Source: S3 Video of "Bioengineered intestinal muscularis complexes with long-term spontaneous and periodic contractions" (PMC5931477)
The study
The authors isolate cells from the smooth muscle layers of the small intestine (intestinal muscularis cells: smooth muscle cells, enteric neurons and glia, interstitial cells of Cajal) and test a serum-free culture medium, the "muscularis medium", against traditional serum medium.

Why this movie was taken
It is part of the basic description of murine cells in the muscularis medium, with no stimulus applied. Cells come from 3 to 7-day-old GFP-expressing mice, spent 2 days in serum medium and were then moved to the muscularis medium. Green is GFP: it shows the cells, does not tell cell types apart and is not a calcium sensor; brightness can vary with how densely cells are packed. Single-panel widefield fluorescence, black side borders. Clips of about 30 s each, in real time, play one after another for days 7, 14, 21, 28, 35, 42, 49 and 56, with the day printed at the top. All are from the same sample; whether the field is the same is not stated. 40x magnification, field about 3.7 mm², room temperature; no scale bar seen.

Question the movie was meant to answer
Do the cultured cells move on their own, and do any movement, its timing and the cells' arrangement differ between culture days?

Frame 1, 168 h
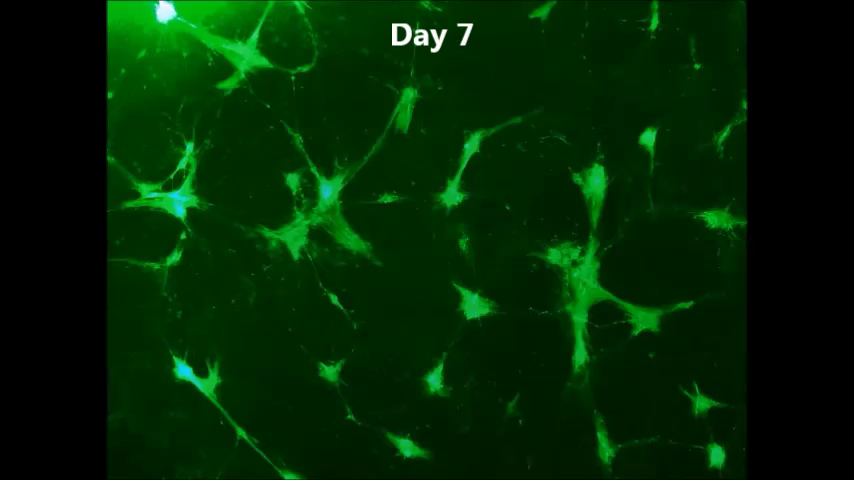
The muscle wall of the intestine moves because several cell types work together. In intact gut, interstitial cells of Cajal generate slow electrical waves that spread through gap junctions to smooth muscle cells, where calcium entry drives actomyosin shortening; enteric neurons, supported by glia, adjust that rhythm. Here these cells have been dissociated from newborn mouse muscularis and must rebuild their contacts on a dish without serum. The experiment asks whether they move with no stimulus, and whether movement and arrangement change over weeks. GFP fills the cells without identifying them or reporting calcium, so contraction would have to appear as shortening or tugging.

At day 7 the culture is an open, partly connected network. Small groups of spread, angular cells with several arms meet at junctions, while other cells sit alone with wide bare gaps around them. The broad, streaked bodies are probably smooth muscle with aligned actin bundles; the thin, beaded strands bridging gaps could be neurites, glial or interstitial-cell processes, or drawn-out cell tails. The intense spot in one corner is probably a dense cell clump. Straight, taut-looking bridges suggest cells pulling on one another, but one frame cannot show whether they contract, or whether contacts are electrically coupled.

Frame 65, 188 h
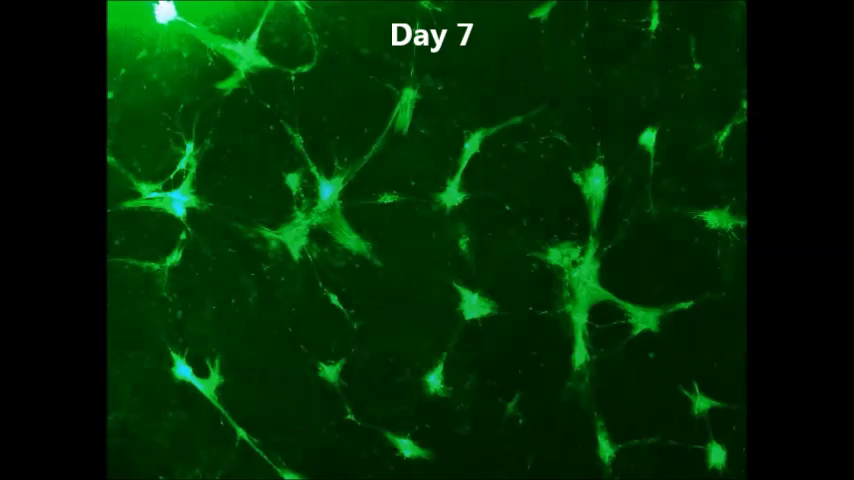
The large branched cluster contracts and relaxes once on its own, which supports the suspicion that cells here pull on one another. The label still reads day 7 and the clip is real time, so this spans a few seconds, not hours. The cluster's lower arm shortens abruptly, probably in under a second, uncovering a faint trailing strand, then lengthens more slowly until its tip is nearly back where it began. The star-shaped cell joined to it by a taut bridge appears to be drawn slightly inward and released, while unattached neighbours stay put, which argues against stage drift.

Quick shortening and slower recovery suit phasic smooth muscle: calcium probably rises, myosin light chain is phosphorylated and actomyosin pulls, then calcium removal and dephosphorylation release tension. The trigger could be the muscle itself, a pacemaker cell or a neuron; GFP cannot say which. Other groups show no clear twitch, so activity is local, without evident coordination across the gaps.

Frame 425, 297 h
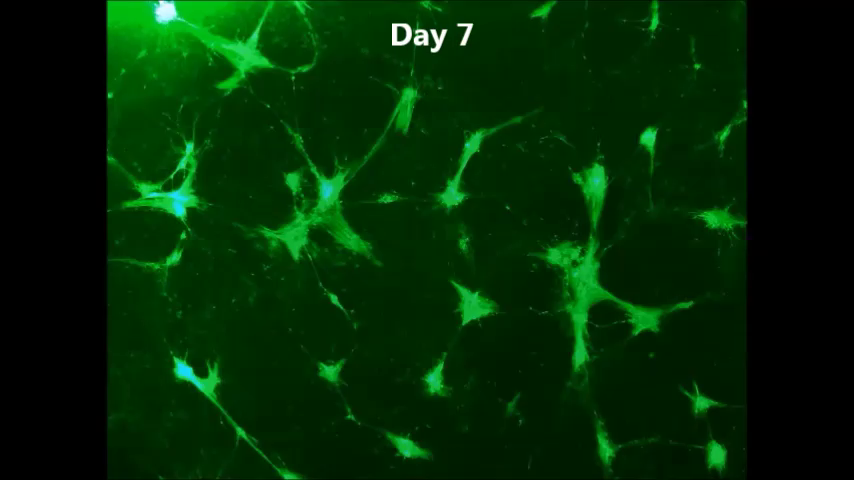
The large cluster twitches twice more over this stretch of roughly 24 seconds of the same day 7 clip, so its contraction is a slow rhythm rather than a single event. Each time the lower arm shortens within about a second, stays short for a second or so and lengthens over the next two or three; the star-shaped cell on its taut bridge is drawn in slightly and released with it. Successive twitches lie about 8 seconds apart, a rate near 7 per minute. No fourth twitch follows in the remaining ten seconds or so, so the pacing can pause.

The long cell at the edge of the network makes very small repeated shifts of its forked end, at a similar interval but not together with the cluster, perhaps weak shortening of its own. The other groups keep their shape and contacts, so activity remains local.

In living mice the proximal small intestine contracts at the slow-wave frequency of about 40 per minute (PMC7817771). Room temperature and sparse contacts between pacemaker cells and muscle are probable reasons for the slower pace here. Resting tension evidently persists between twitches, because the bridges remain straight.

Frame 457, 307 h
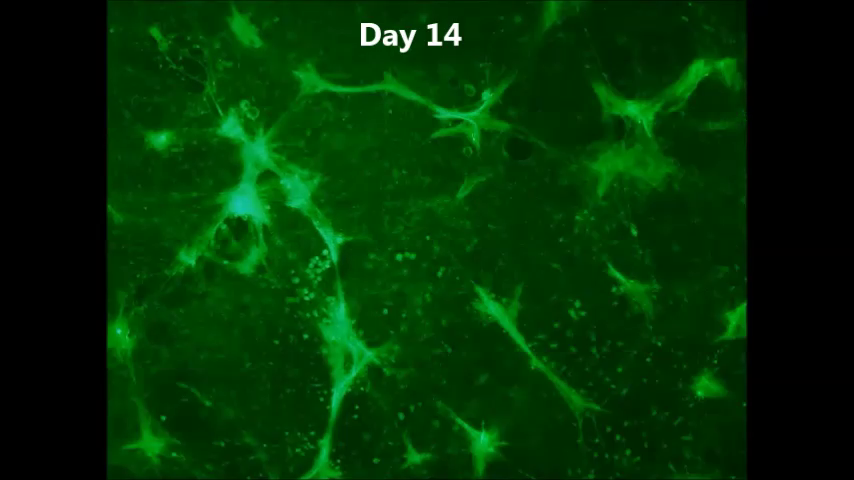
The day 14 culture has its cells gathered into longer, thicker cords, suggesting that muscularis cells keep joining and pulling together during the second week. Before the cut, the day 7 groups show no further clear contraction. The jump then spans a week, and since the field may differ, individual cells cannot be followed across it.

Several bodies now merge at nodes and continue as a chain with taut, concave edges, the shape expected when actomyosin tension is balanced by a few anchorage points. Cell migration, adhesion and traction could all build such cords; proliferation may contribute. Fine branching processes leave the upper end of one cluster, possibly neurites or glial processes, though GFP cannot identify them. A faint, streaky signal fills the gaps, perhaps thin spread cells or out-of-focus light. The small round and ring-shaped bodies are probably blebs or remnants of dying cells, so some loss may accompany the remodelling. Whether these cords contract must come from the following frames.

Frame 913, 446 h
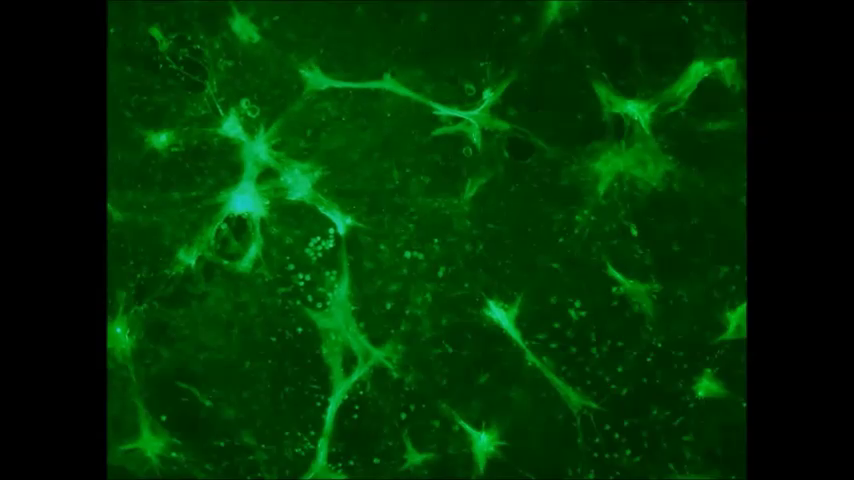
The day 14 cords beat rhythmically on their own throughout this stretch of roughly 30 seconds. The angular body in the upper chain gathers and spreads about nine times, once every 3.3 seconds or so, its arm hauling the joint to the next group upward. The clusters above it, including the one around the small ring, shorten at the same moments, so this whole upper unit is coordinated.

The lower group follows another schedule, compacting four times at intervals of roughly 5 seconds. When it shortens, the upper body is drawn out toward it, so one muscle segment stretches the next through their shared bridge, and mechanical coupling reaches further than synchrony. The separate long cell shortens five times, about every 5.6 seconds, its forked end pulled toward its far anchor, which suggests its own trigger. Even a detached star-shaped cell gathers its body slightly and repeatedly without shifting, probably contracting against firm anchors; this fixed position also excludes drift.

Smooth muscle calcium cycling probably drives this, paced locally by the muscle itself, interstitial cells or neurons. Beating is faster and much more widespread than at day 7, with at least three rhythms side by side.

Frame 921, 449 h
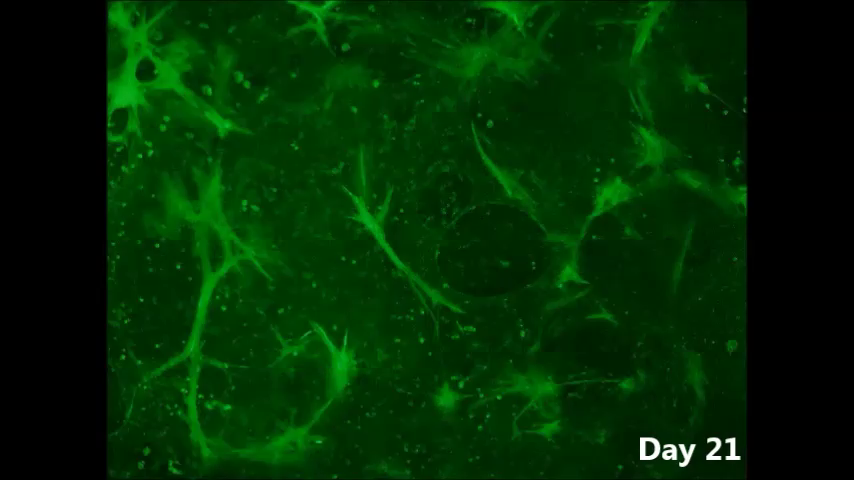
Over the week between clips, the muscularis cells have kept much of their architecture while rewiring some links. Contrary to my earlier caution about the field, this is recognisably the same territory, displaced in view: the forked long cell, the branched cord with its triangular loop, and the cluster enclosing two holes all persist. Anchored muscle-like cells can therefore survive and hold position for a week in this medium.

The taut bridge from that cluster to the branched cord has thinned almost to nothing, leaving the cord's upper end splayed. Repeated pulling may have outlasted its adhesion, or the shared process simply retracted. Elsewhere, two angular cells that looked separate at day 14 now share a bridge, and a nearby spindle cell has lengthened toward them, probably through process extension, migration and traction.

Early in this clip the cluster and cord hold still, so nothing yet shows contraction. The dimmer GFP does not establish loss of health or activity.

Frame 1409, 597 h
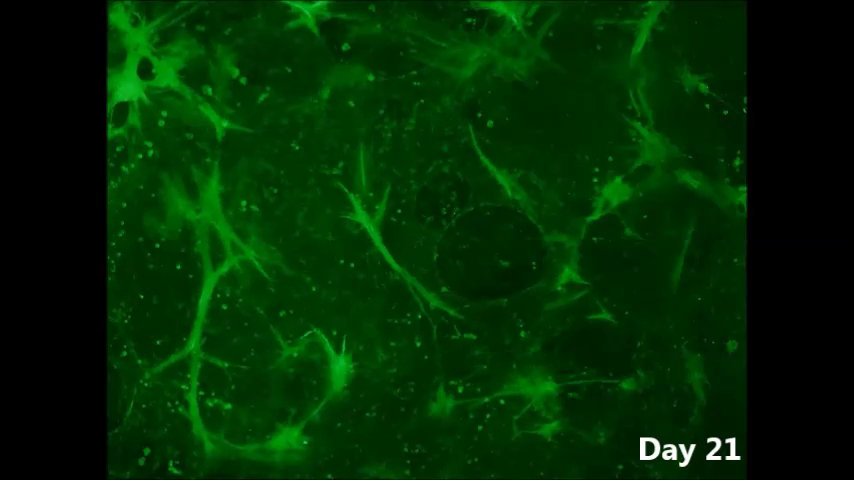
Several muscle units beat on their own at day 21, each at its own pace, over roughly 32 seconds of this clip. The branched cord contracts about five times, first some 7 seconds apart and later 3 to 4. Each time its splayed processes draw together and the triangular loop narrows within about a second, then reopens over several, the fast-on, slow-off course of phasic smooth muscle. As it shortens, the neighbouring cluster's arm is drawn out toward it and recoils, so the thinned bridge still carries force and its adhesion has not been outlasted.

The holed cluster also generates force. It narrows and widens about eight times, close to every 4 seconds, with no fixed relation to the cord's beats; being joined mechanically is evidently not enough to make the two fire together. The forked long cell shortens clearly once, early in the clip, and is otherwise mostly extended. The node at the base of the ring tightens a few times, usually just after the cord, perhaps pulled or recruited by it.

Spontaneous contractility has thus survived into week three with local rhythms, probably because electrical contacts between groups are sparse. The initiating cells cannot be identified.

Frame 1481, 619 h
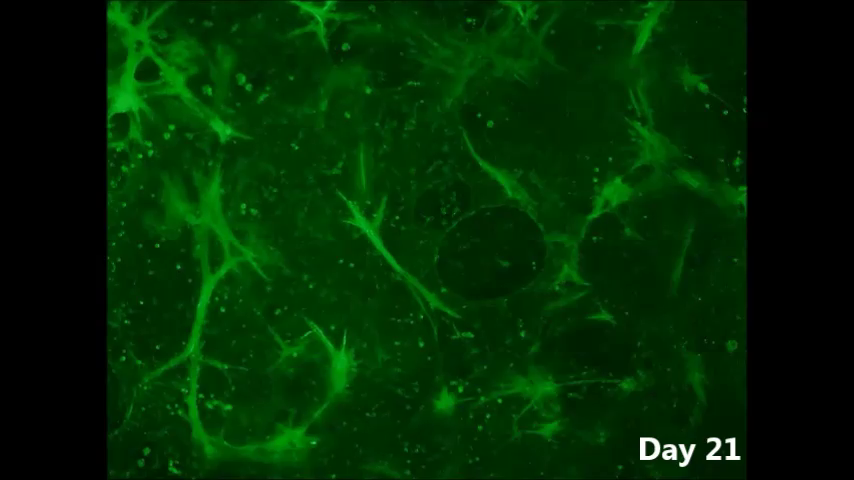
The holed cluster continues its regular beat of about 4 seconds. It begins this stretch of roughly 5 seconds still somewhat compact from one contraction, relaxes so that its upper hole widens and its arm extends toward the branched cord, then in a fraction of a second narrows the hole and draws the arm back. It has largely relaxed again by the end. The cord barely moves meanwhile, so the cluster is pulling by its own force and not following the cord.

The interval matches the cluster's earlier beats, so this is a sustained rhythm, paced either by calcium cycling in the muscle or by a pacemaker cell. GFP cannot tell these apart.

The forked long cell, which had shortened clearly only once before in this clip, shortens again while the cluster is open, both ends drawing toward its middle, and re-extends over about two seconds, partly while the cluster contracts. A cell that fires twice in about half a minute beside a cluster that fires every 4 seconds is probably triggered separately, although a link that conducts only occasionally would look the same.

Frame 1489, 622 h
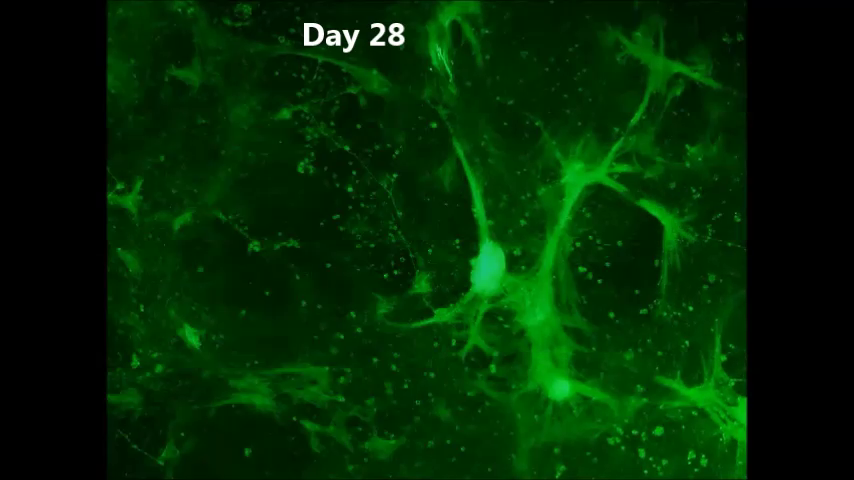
Just before the day 21 clip ends, the spindle-shaped cell anchored at the rim of the round clearing contracts. Within a fraction of a second its free upper tail pulls in toward the rim and its body thickens, while the clearing keeps its outline. The branched cord, holed cluster and forked cell barely move, so this is another local twitch, probably smooth muscle actomyosin with its own trigger.

By day 28 muscularis cells form a broad, many-layered-looking cord whose branches end in splayed, fibrous tips, presumably adhesions resisting tension. I cannot match this region to day 21, so the thicker cord may reflect either another week of gathering or simply a different area. Two compact, intensely GFP-bright bodies sit along the cord, probably densely packed cells piled up by traction. They could be ganglion-like groups of neurons and glia, but GFP cannot show this. A fine beaded strand crossing the sparse area may be a neurite. Whether the cord contracts remains to be seen.

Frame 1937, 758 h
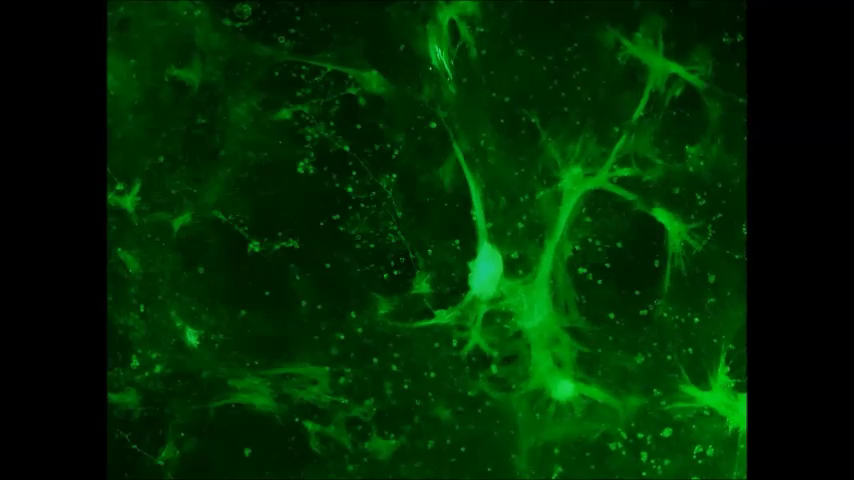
The day 28 cord beats regularly on its own, and its main trunk shortens as one multicellular unit about ten times in roughly 30 seconds, once every 3 seconds. At each beat the lower GFP-bright body is hauled up the trunk while the larger one is drawn toward it and its long arm shortens; then both return outward. The two bodies converge together, so the trunk probably contains aligned smooth muscle joined mechanically, and perhaps by gap junctions. Their movement does not show whether they are ganglion-like or themselves contractile.

The splayed side branch shares this beat but skips some. When it gathers it does so about half a second before the trunk shortens, and on several beats it stays extended, as if a common trigger sometimes failed to excite it. The angular group near the cord's lower end pulls in its arms first at about every second trunk beat, then every 2.8 seconds, slightly faster than the trunk, so that it fires progressively earlier in the trunk's cycle. That drift is what a weakly coupled or separate pacemaker would produce.

Scattered cells in the sparse area stay put, excluding drift. Coordination thus spans more cells than in earlier clips, with neighbouring units only loosely entrained; the pacemaker cannot be identified.

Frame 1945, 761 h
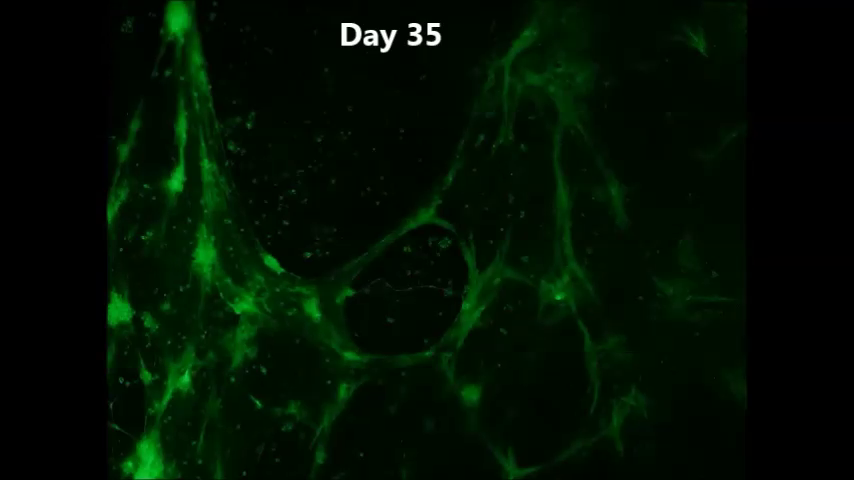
By day 35 the muscularis cells are linked into a continuous mesh of cords around rounded bare openings, so a pull in one strand could reach many others. The clip has changed across another week and I cannot match this region to day 28, so the difference may reflect further remodelling or simply another area. The smooth, inward-curving edges of the cords suggest actomyosin tension shared between anchored junctions, as cells gather into strands and leave clearings.

Several small, dense GFP-bright clumps sit along the cords and at their junctions. The pattern resembles ganglia and connecting strands of the myenteric plexus, but these could equally be muscle cells heaped by traction. A very thin filament crosses the closed central opening in a slack, wavy course, so it carries little tension; it is probably a neurite or glial process rather than muscle.

Dimmer GFP in the sparser cords probably reflects thinner packing. This single moment cannot show contraction, or whether the connected mesh shortens together.

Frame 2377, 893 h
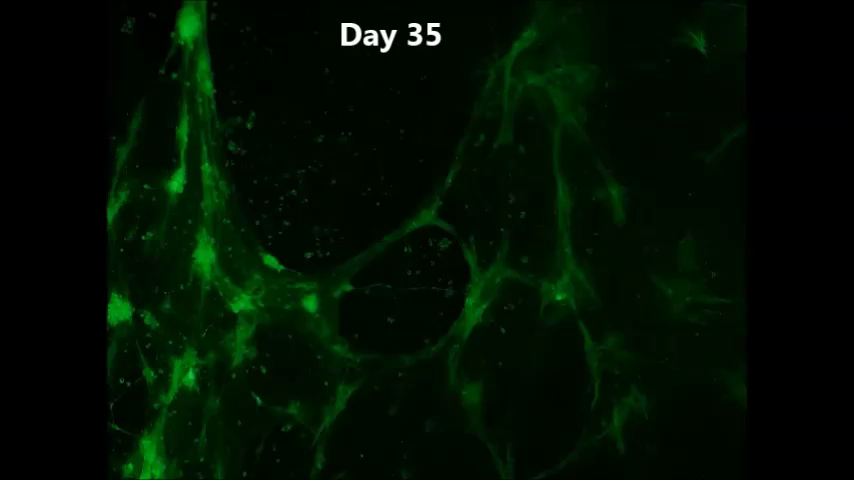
The day 35 mesh beats on its own, with two opposing sets of muscle taking turns to pull on the central opening. For the first 5 to 6 seconds only the trunk side is active: it gathers and relaxes, drawing the near wall away so that the thin filament is pulled straight. The filament's slackness therefore reports how far apart its anchors are, and says little about the filament itself.

The cord on the opposite side then gathers into a dense knot while the neighbouring branched junction compacts with it, and the upper node is dragged toward them. This joint contraction recurs six times, first about every 4.5 seconds, with the last interval only half as long, and both groups spread again in between. The shared link toward the upper node thins at each pull and recovers, so it is stretched rather than broken. Firing together six times makes chance unlikely and suggests a shared trigger, perhaps through gap junctions or a common pacemaker, although stretch from one could also recruit the other.

Late in the clip the trunk-side cells gather about every 2 seconds, between the pair's contractions. Loose cell remnants stay put, so this is not drift. Coordination is regional, with the two sides largely alternating.

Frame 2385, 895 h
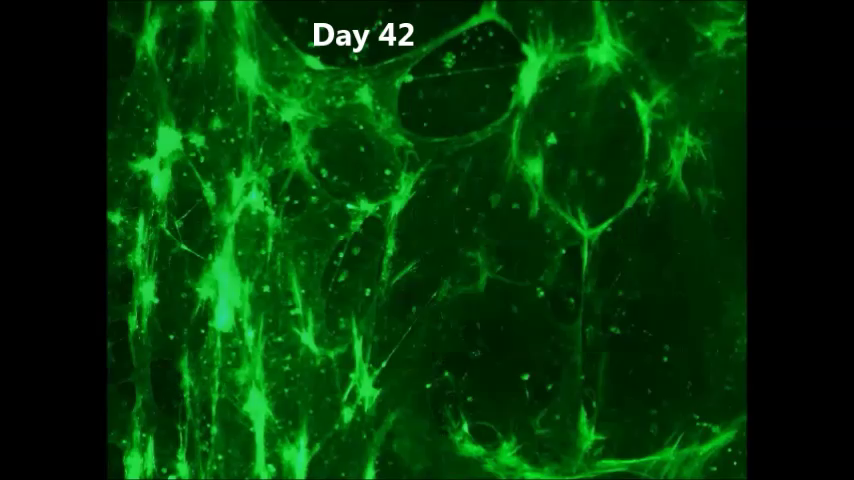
Just before the day 35 clip ends, the cord beside the central opening and the neighbouring branched junction shorten together again. Their link pulls straight, the opening's upper node is drawn toward the knot, and a V-shaped junction below is hauled into view. Repeated joint shortening strengthens the case for a shared trigger or electrical coupling, though stretch could still recruit one partner. It appears to take a fraction of a second, but the label vanishes here, so a splice could exaggerate the speed.

By day 42 the same opening, its crossing filament and the adjoining ring persist, displaced in view, so this mesh has kept its anchorage for a week. The knot and junction are again compact, either contracting or resting shorter. The V-junction is tethered by a long strand toward a curved cord. Parallel, clump-bearing cords, mostly in newly seen territory, suggest aligned muscle; fine branched processes near the clumps may be neurites. The stronger GFP signal across the whole field may reflect exposure rather than growth.

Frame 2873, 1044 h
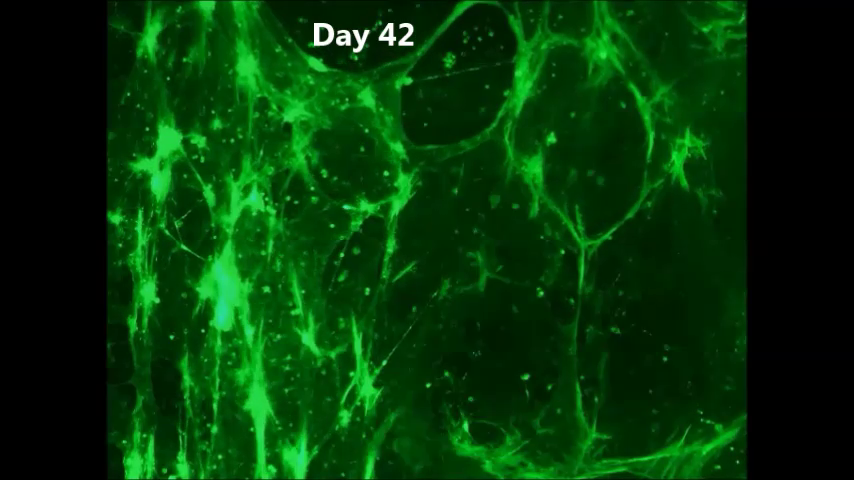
The branched junction drives a steady beat at day 42, and the cord beside the central opening joins it on some beats, which settles my last question: their compact shape was contraction, not a shorter resting length. Over roughly 32 seconds the V-junction below is hauled up and slides back about ten times, mostly every 3 seconds, with one pause of about 6 seconds between pulls during which cord, junction and V-junction all stay relaxed before starting again together. The junction gathers with most pulls. The cord knots up strongly on only about half of them, each time drawing in the opening's upper node, and more weakly on others.

The same two groups shortened together at day 35, so their link has probably kept its coupling for a week, electrical or stretch-mediated. A cord that answers only some beats suggests that transmission is incomplete.

The opposite lower corner of the opening is drawn toward the small cluster below it from time to time, clearly so near the end while the pair is relaxed, probably a separate local contraction. The detached star-shaped group tightens five times, about every 7.5 seconds, on its own schedule. The parallel, clump-bearing cords make only small repeated movements, so alignment and cell density alone do not ensure strong activity.

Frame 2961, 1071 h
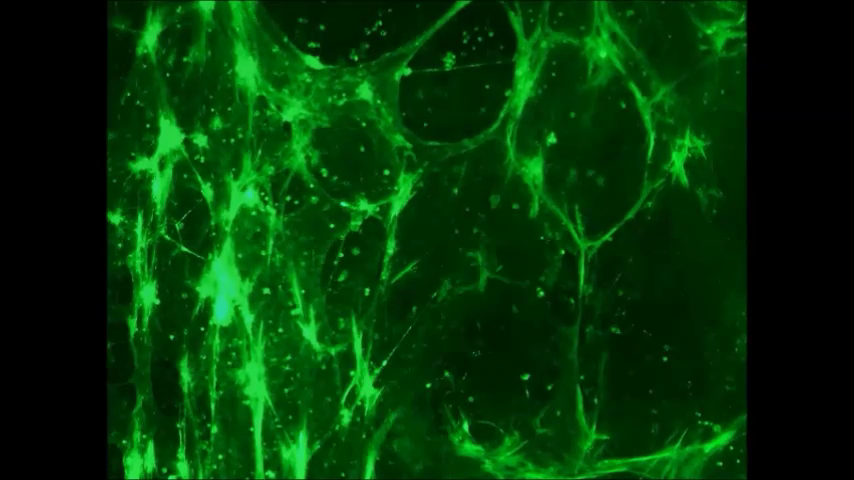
The branched junction beats twice more at day 42 while the cord beside the opening stays mostly spread. Over roughly 6 seconds the V-junction is hauled up within about half a second, slides back, and is hauled up again about 3 seconds after the first pull, continuing its earlier rhythm with the same fast-on, slow-off course. The junction gathers plainly with the first pull and less with the second.

Near the first pull the corner that had been drawn toward the small cluster parts from it, leaving only a faint link, and the opening's lower strand lifts. The cluster probably relaxed as actomyosin pulled from the other side, so the two behave like opposing muscles sharing a strand; chance timing could also explain it.

Among the parallel cords, one dense body sits drawn down its strand at the start and slides back up within a second or two, where it stays. It was probably released from a brief pull, so these cords are not inactive. The others barely move.

